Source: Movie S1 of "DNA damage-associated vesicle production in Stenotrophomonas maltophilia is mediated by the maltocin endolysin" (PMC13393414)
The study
The authors work with a clinical strain (44/98) of the Gram-negative bacterium Stenotrophomonas maltophilia. They study how cells respond to DNA-damaging drugs, and test the role of LysSM, a predicted cell wall-degrading enzyme (endolysin) encoded by the gene mal in a phage tail-like gene cluster.

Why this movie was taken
To follow LysSM in live cells after a high dose of norfloxacin (10 µg/mL), an antibiotic that causes DNA damage. The cells carry mal fused to eGFP, so green reports LysSM; there is no second marker. Norfloxacin was put on cells on a poly-L-lysine-coated dish for 1 minute, then removed. Single panel, spinning disk confocal, ambient temperature. The printed clock runs from 00:00 to 03:14 (read as min:s), about 2 s per frame over 98 frames; the methods instead state 5 s intervals for 5 min. It is not stated how long after the drug the clock starts. The white arrow marks a cell chosen by the authors. Scale bar 5 µm.

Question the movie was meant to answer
Do the amount and the distribution of the LysSM signal within cells change over time after norfloxacin, and if so, how?

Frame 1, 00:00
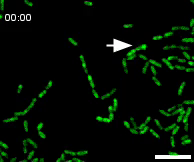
These Stenotrophomonas maltophilia rods carry LysSM, a predicted endolysin, fused to eGFP, so the signal reports where the enzyme sits and roughly how much there is. Such enzymes cut peptidoglycan, the mesh between the two membranes that holds the cell against turgor. An endolysin in the cytoplasm is normally kept from its substrate by the inner membrane, and in phage systems a holin or export signal lets it across. Norfloxacin traps gyrase and topoisomerase IV on DNA, causing breaks; in other bacteria these activate RecA and the SOS response, which can switch on phage tail-like clusters. In Pseudomonas aeruginosa, the endolysin of such a cluster causes explosive lysis, in which a rod rounds up within 5 to 10 s and then bursts [PMC4834629]. The movie asks whether LysSM changes in amount or place after a brief drug pulse.

At clock zero, essentially every visible rod already contains LysSM-eGFP. Without an untreated frame, I can't tell basal expression from early induction. The rods, mostly about 1 to 2 µm long, are intact in outline, many end to end as if recently divided, with no obvious rounding or ghosts. LysSM mostly fills the cell body, with mild graininess partly due to noise. At the arrow, two rods, or one dividing cell, meet end to end, and LysSM is strongest at the far end, already near the top of the display range. This could be local accumulation or a thicker or better-focused end.

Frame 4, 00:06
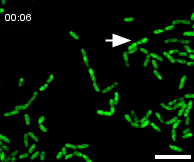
The cells show no clear biological response over these six seconds. LysSM still fills the bodies of the rods, and I see no cell rounding, losing its contents or disappearing within the field. The enzyme is therefore not yet opening the wall enough to cause visible lysis, though its activity can't be read from eGFP. The signal becomes about a third fuller, and less grainy, in cells across the field at once, but this comes while the whole field slides by almost 1 µm, so settling focus is the likelier cause. New LysSM-eGFP is an unlikely source, because transcription, translation and eGFP maturation together take minutes.

In the arrowed cell, LysSM stays stronger at the pole facing away from its neighbour, though the contrast with the rest of the cell softens by 00:06. Its persistence argues against noise, and its place at the free end makes overlap with the neighbour unlikely. Local accumulation is possible, but so is a tilted cell with that pole in better focus. The softening is weak evidence of spreading, because that pole is near the top of the display range and can't brighten with the rest.

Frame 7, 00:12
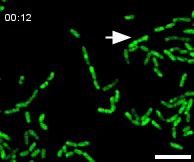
LysSM stays inside the rods without a resolved change in amount or distribution, and every cell I can follow keeps its outline, so the population remains in its pre-lysis state 12 s into the recording. Slight changes in graininess come and go, including a two-lobed look in one small isolated cell, and I would not read them as clustering.

What does hold steady is variation between cells: a pale, elongated rod or end-to-end pair near the arrowed group stays dimmer than its neighbours. Those cells may hold less LysSM, or lie slightly out of focus.

The far-end enrichment in the arrowed pair also persists, although the arrow tip falls near their junction, so my earlier choice of cell is uncertain. In other bacteria, free cytoplasmic GFP fusions mix along a cell this short within about a second. A real bias lasting 12 s would therefore suggest binding, aggregation or exclusion by the nucleoid; cell tilt could produce the same pattern.

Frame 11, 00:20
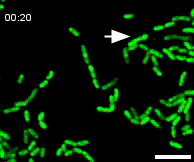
LysSM-eGFP remains inside intact rods, and I see no rounding, ghost formation or loss of a cell by 20 s. Every cell dips slightly at 00:14, then becomes about 1.5 times brighter and more evenly filled in the single step from 00:14 to 00:16, after which the signal levels off. Synthesis and eGFP maturation would raise the signal gradually and unevenly, so a change in focus or display level is more likely than a burst of LysSM production. Faint material just beyond the arrowed pair's free end also comes into view with this step, as expected if dim objects had been cut off before.

The step limits what the earlier patterns can tell us. The arrowed pair now looks almost uniformly filled, but its far end was already near the top of the display range and could barely brighten while the rest caught up. The evenness therefore does not argue against LysSM concentrating there. The small two-lobed cell has also evened out, so I have no support for stable clustering in it. The pale end-to-end pair stays dimmer after its neighbours brighten, which fits lower LysSM content, though a different depth remains possible.

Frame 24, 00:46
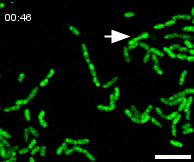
LysSM-eGFP stays inside intact rods through 00:46. I see no cell rounding up, emptying or disappearing, so if norfloxacin damage has already triggered a response, it has not yet reached visible wall failure.

What changes is a slow, modest loss of signal, about a tenth, shared by rods across the field. The lone rod between the two right-hand groups fades no more than the rest. Because cells fade together while keeping their shape, photobleaching or slight defocus is more likely than LysSM degradation or leakage. Many rods look slightly grainier as they dim, which is not good evidence of clustering. Faint specks appear between cells, but they could be noise and don't show enzyme release.

In the arrowed pair, the far end again looks brighter than the stretch behind it. The stretch fades with the population while the far end stays near the top of the display range, so the old bias is reappearing as the display eases; it need not be new movement of LysSM. The other rod of the pair remains almost evenly filled from its outer end inward. The net trend gives no sign of new LysSM accumulating.

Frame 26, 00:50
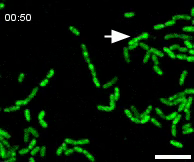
LysSM-eGFP stays within intact rods over these four seconds, with no resolved redistribution and no cell rounding, emptying or vanishing. The population therefore still shows no lytic response. The signal drops by about 4% on average at 00:48 and does not recover by 00:50. Such a small shared change fits a slight focus shift on top of slow bleaching better than loss of enzyme, and four seconds is too short for new LysSM to be made and become fluorescent.

In the arrowed pair, both outer parts remain brighter than the junction. That is consistent with less cytoplasm at a division constriction, so LysSM need not be actively concentrating there.

The faint patch just beyond the pair's outer end stays put in all these frames, so it is unlikely to be random noise. It may be a dim or out-of-focus cell, or perhaps debris; with no cell seen bursting beside it, I can't call it released LysSM.

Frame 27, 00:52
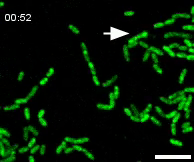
LysSM-eGFP shows no resolved change in amount or distribution over these two seconds, and every rod I can follow stays intact. The cells all move together by a small, equal step, which is stage or sample drift rather than motility, and they keep their spacing and contacts as expected for bacteria held by poly-L-lysine. Slight smoothing or graininess in individual rods is no larger than the usual frame-to-frame flicker.

In the arrowed group, the free far end remains the brightest part, with weaker signal in the narrow stretch toward the junction. A correction: the inner part lies flank to flank with another rod, and their boundary blurs at 00:52, so some of the brightness I assigned to that part of the pair may come from this neighbour. The far-end bias is the better candidate for real LysSM enrichment, though tilt still can't be excluded. The faint patch beyond that end drifts with the cells, so it is probably attached to the surface rather than freely diffusing enzyme.

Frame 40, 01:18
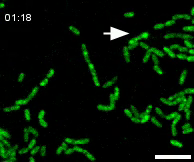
LysSM-eGFP signal falls by roughly a tenth across the population while the rods stay intact, so 78 s into the recording there is still no visible lysis and no net rise in enzyme. Most of the fall comes in one step of about 7% between 00:56 and 00:58, with a shallower decline around it. Nearly all cells drop together without changing shape, so a change in display or focus explains the step better than degradation or leakage; bleaching may explain the slow part. Sparse specks in the empty areas are spread widely rather than around any one cell, so most look like noise, not enzyme released from a burst cell.

In the arrowed group, LysSM at the free far end stays bright while the narrow stretch behind it and the flanking rod dim, so the end stands out more. Relative to the population it only returns to about where it stood before 00:16, so a bias hidden by near-saturated display is likelier than polar accumulation. The rod at the other end of the group does change modestly: LysSM, evenly spread at first, is now about 20% stronger at its outer tip than further in. This could be early redistribution, or the rod tilting in focus. Neighbouring rods show no comparable new polar spots, so this is not a population response.

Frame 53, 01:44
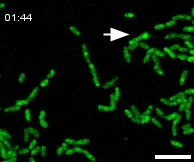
LysSM-eGFP stays inside intact rods through 01:44, with no rounding, emptying or loss of a cell, so lysis is still not visible about 26 s later. The population signal has stopped falling and is essentially flat over this interval. Bleaching may have slowed, or something in the display may be offsetting it; no cell shows a clear rise in enzyme.

In the arrowed group, LysSM remains brightest at the free end, with a second bright region at the opposite end and a dimmer, narrow stretch between. The whole structure is about 3 µm long, so the "pair" may be one elongated or constricting cell with LysSM toward both poles. Nucleoid exclusion or polar binding could produce this, as could a thin septal region or overlap with the flanking rod. The free end does not stand out further from the population, but it sits near the top of the display range, so a small gain or loss there can't be read. The opposite tip keeps its modest lead over the rest of its rod, so that pattern is more than a passing fluctuation.

One tiny speck in open space recurs at the same spot, unlike the scattered noise, but no neighbouring cell has burst to supply it.

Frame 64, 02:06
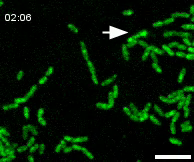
LysSM-eGFP remains inside intact rods through 02:06, and I see no rounding, emptying or loss of a cell, so there is still no visible lysis just over two minutes into the recording. The population signal turns upward by about 5%, in most cells together. Grain in the empty areas grows evenly at the same time, plainly by 01:56, which fits a shift in display level or baseline better than released enzyme or synthesis in every cell. A small real gain in LysSM could be hidden within it.

The arrowed group keeps LysSM strongest at its free end, and by 02:06 the opposite end shows a more compact spot, about 40% brighter than the inner part of that rod, compared with 20% at 01:44. This strengthens the reading of an elongated or constricting cell, or a pair, with LysSM toward both outer poles, perhaps bound there or excluded from the nucleoid. The contrast grows mainly because the inner part loses ground to other cells, so LysSM need not be newly made at the tip. Changing focus and the flanking rod could still contribute.

The recurring speck persists without any nearby cell changing, so it is probably surface-bound material.

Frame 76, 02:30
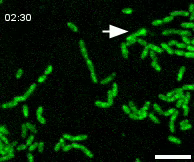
LysSM-eGFP stays inside intact rods through 02:30. None rounds up, empties or disappears, so the peptidoglycan wall is still holding two and a half minutes into the recording. The displayed signal rises by another 7% or so in almost every cell, and rods look smoother. The empty background rises with it, so the change can't be credited to new LysSM: a rising baseline or rescaling is likelier, though slow accumulation beneath it is not excluded.

The arrowed group keeps LysSM brightest at its free end throughout. The compact spot at its opposite end is clearest until about 02:20, then softens and partly blends with the flanking rod by 02:30. It does not vanish: averaged over several frames, that tip stays about 30% brighter than the inner part of its rod. A two-ended pattern that focus, baseline and overlap partly blur therefore fits better than a transient cluster. Polar binding, nucleoid exclusion and a tilted or constricting cell all remain possible.

The recurring speck remains at the same site, again suggesting surface-bound material.

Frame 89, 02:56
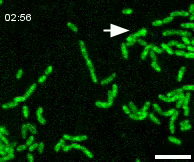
LysSM-eGFP remains inside intact rods through 02:56, and no cell rounds up, empties or disappears, so nearly three minutes of recording still show no visible lysis. The displayed signal climbs by about another 7% in nearly every cell, while the background between them also climbs and dim and bright rods look more alike. Those features fit a rising baseline or rescaling better than induction, although a shared slow rise in LysSM would look similar without a reference. The window is also short for a full SOS response: in Escherichia coli, recA and lexA transcripts were clearly raised in samples 10 min after ciprofloxacin [PMC11002266], and fusion protein must then be made and mature.

The arrowed group again keeps LysSM brightest at its free end, and the opposite tip remains about a third brighter than the inner part of its rod, even when single frames make it look merged with its neighbour. This persistent two-ended pattern could mean LysSM is excluded from a central nucleoid or held near the poles, but a narrow constriction with less cytoplasm would look similar without a membrane or DNA marker.

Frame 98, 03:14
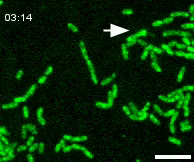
LysSM-eGFP stays inside intact rods to the end of the recording. None rounds up, empties or disappears, so the walls hold throughout. The displayed signal rises by a few percent more in most cells, again together with the background. At 03:14 a few rods look pinched or two-lobed, but this is the last frame, so I can't separate constriction from flicker.

The arrowed group keeps LysSM brightest at its free end. Its opposite tip partly merges with the flanking rod in this frame, but averaged over the last seconds it is still about 30% brighter than the inner part of its rod. The far half of the pale pair is now brighter than most rods while its near half stays dimmer; this is a possible selective gain, but a crowded neighbour and focus could produce it.

Overall, the movie shows LysSM filling most cells, an early step up, a fall, and then a late shared rise of about a quarter from 01:18 that comes with rising background. The arrowed group's free-end bias was there from the start, while its opposite end became polar only during the recording. The movie suggests local redistribution there, but does not by itself establish drug-driven induction. Three minutes may be too short for SOS-driven synthesis, and without untreated cells or a membrane marker, an earlier response or export across the inner membrane could go unseen.

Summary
LysSM is a predicted endolysin, an enzyme that cuts peptidoglycan, the mesh that holds the cell against turgor. Norfloxacin traps gyrase and topoisomerase IV on DNA. In other bacteria the resulting breaks activate RecA and the SOS response, which can switch on phage tail-like clusters; in *Pseudomonas aeruginosa* the endolysin of such a cluster causes explosive lysis [PMC4834629].

Here, essentially every visible rod already carries LysSM-eGFP at 00:00, mostly throughout the cell body. Signal rises about 1.5-fold across the field in one step at 00:14–00:16, too abrupt and shared for synthesis. It then falls by about a quarter to 01:18, partly in a second step at 00:56–00:58, stays flat to about 01:44, and climbs again by about a quarter to 03:14 in all measured cells. The background climbs with it and cells look more alike, so a rising baseline or rescaling probably explains much of the late rise. The arrowed group keeps more LysSM at its free end, though near-saturated display hides this around 00:20, and its opposite end becomes polar during the recording. No followed cell rounds up, empties or disappears by 03:14. The walls therefore hold, and any LysSM activity stays below visible lysis.

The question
The movie answers this partly. The displayed amount changes: up (00:00 to 00:20), down (by 01:18), then up again (02:06 to 03:14). The early steps are best explained by focus and display. The late rise has the direction expected of *mal* upregulation, but its matching background rise means I can't assign it to LysSM. The distribution shows no clear population-wide shift. The best local change is in the arrowed group, where the opposite tip goes from no brighter than its rod's inner part at 00:20 to about 20% brighter at 01:18, 40% at 02:06 and 30% at 03:14. The free-end bias is present at 00:00, so its origin went unseen. A weak or earlier response remains possible, because the delay after the drug is unknown, the printed and stated intervals disagree, and there is no untreated control.

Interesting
First, the arrowed group's two-ended signal could mean that LysSM binds poles, aggregates or is excluded by the nucleoid. In the paper's second movie, described as showing polar foci, a dim cell gains LysSM at both ends while its neighbours fade, which makes a polar reading plausible here. I have moderate confidence in the pattern and low confidence in the cause, since tilt, constriction and the flanking rod could mimic it. Z-stacks with DNA and membrane dyes, plus FRAP and free eGFP as a control, would separate these.

Second, the faint patch beyond that free end appears with the step at 00:16, persists and drifts with the cells (00:20, 00:52), and brightens late with the background (03:14). It could be a poorly expressing cell, a remnant of earlier lysis or debris. I am confident that it persists, not what it is. Phase contrast with propidium iodide and a membrane dye would help.

Third, only the far half of the dim end-to-end pair near the arrowed group catches up with other rods by 01:18 and exceeds most by 03:14; the near half stays dimmer. Selective LysSM accumulation is possible, but focus and light from a close neighbour are serious alternatives. Longer imaging with a constitutive red reference, in untreated and *recA* mutant cells, would test this.

